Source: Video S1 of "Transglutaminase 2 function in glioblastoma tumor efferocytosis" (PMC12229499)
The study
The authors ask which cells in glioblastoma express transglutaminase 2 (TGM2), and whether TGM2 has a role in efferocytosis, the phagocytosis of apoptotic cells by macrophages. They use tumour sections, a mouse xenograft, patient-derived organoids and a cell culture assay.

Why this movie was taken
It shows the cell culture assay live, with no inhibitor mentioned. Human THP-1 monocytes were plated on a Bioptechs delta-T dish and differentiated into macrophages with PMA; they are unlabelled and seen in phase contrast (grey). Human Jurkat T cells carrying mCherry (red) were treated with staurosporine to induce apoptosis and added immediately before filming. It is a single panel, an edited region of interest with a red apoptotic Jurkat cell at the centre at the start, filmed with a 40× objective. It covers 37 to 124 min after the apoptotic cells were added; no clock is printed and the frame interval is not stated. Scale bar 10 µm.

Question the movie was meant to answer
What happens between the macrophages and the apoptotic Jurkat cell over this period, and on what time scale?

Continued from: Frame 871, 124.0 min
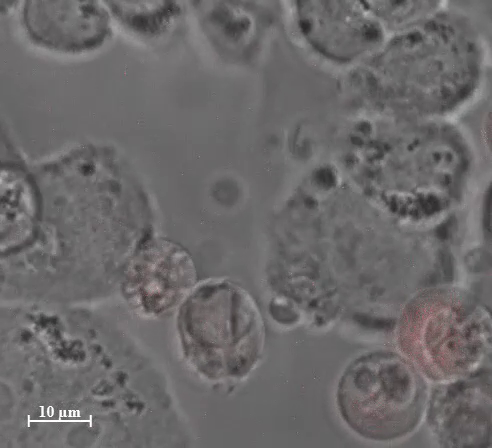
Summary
Macrophages clear apoptotic cells by binding exposed "eat-me" signals such as phosphatidylserine, wrapping actin-driven membrane around the corpse and digesting it in lysosomes. Here capture was slow and stepwise. From 37 to about 61 min the mCherry-filled Jurkat cell moved among its neighbours, and contacts with the body-packed and ragged cells formed and failed. At about 62-64 min folds of the flat macrophage touched it and let go. From about 68 min contact resumed; between 73 and 80 min folds climbed over the corpse and its bright phase rim faded on the covered sides, as if it were becoming embedded. At 82-83 min the ragged cell swung 5 µm away without taking the corpse along. Near 97 min a membrane arc crossed the free side, leaving a lasting dark band, so the corpse was probably enclosed. Around 101-108 min macrophage edge and corpse moved back about 2 µm together. Between 109.6 and 110.2 min the corpse lost about 90% of its mCherry, probably through membrane rupture, while lying inside the macrophage's outline. It then fragmented, leaving by about 115.9 min a granular patch and a smooth body, probably condensed nucleus, about 5 µm wide, which persisted at the margin to 124 min. Other round, weakly mCherry-bearing cells stayed largely intact.

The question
The movie answers this largely. The flat macrophage first touches the corpse at about 62 min, holds it from roughly 73-80 min and probably wraps its free side near 97 min. The corpse then loses its mCherry within one 0.6 min sampling interval, about 13 min after that wrapping, and breaks up over about 6 min. The 65.2 min frame shows it with a complete bright rim, 79.6 min shows folds over its shoulder, 97.6 min shows the membrane arc, and 109.6-110.2 min captures the mCherry loss. At 115.9-124 min granular remains occupy the macrophage's edge. A sealed phagosome and lysosomal digestion are not resolved, so engulfment is likely but digestion is unproven. One corpse, without a macrophage membrane marker or a macrophage-free control, cannot separate engulfment-driven lysis from coincident secondary necrosis.

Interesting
The held corpse loses its mCherry abruptly, and no mCherry appears in the macrophage's cytoplasm. In worm embryos the membrane of an engulfed corpse breaks down about 10 min after internalization, but its contents stay in the phagolysosome (PMC11581207), and mCherry resists acid quenching (PMC3931630). Escape to the medium through an unsealed cup is therefore the simplest explanation. I am confident of the loss and moderately confident that it did not enter the cytoplasm, but not of its cause. Membrane-labelled macrophages, an impermeant DNA dye and a dextran in the medium would show whether the compartment was open, and Jurkat cells without macrophages would time spontaneous lysis.

First touch to probable wrapping takes about 35 min, with at least one contact released. The corpse may have exposed too little phosphatidylserine at first, or staurosporine carried over with it may have slowed kinase signalling in the macrophage. My confidence is moderate for the delay and low for the reason. Live annexin V, an actin reporter in the macrophage and corpses washed to different extents would test this.

Several round, probably apoptotic cells stay beside macrophages for 87 min without clear engulfment, while this corpse is captured. Prey may differ in phosphatidylserine exposure or "don't-eat-me" signals, or some may be phagocytes. My confidence is moderate for the difference and low for the reason. Live annexin V, CD47 staining and lineage markers, followed over many encounters, would test this.

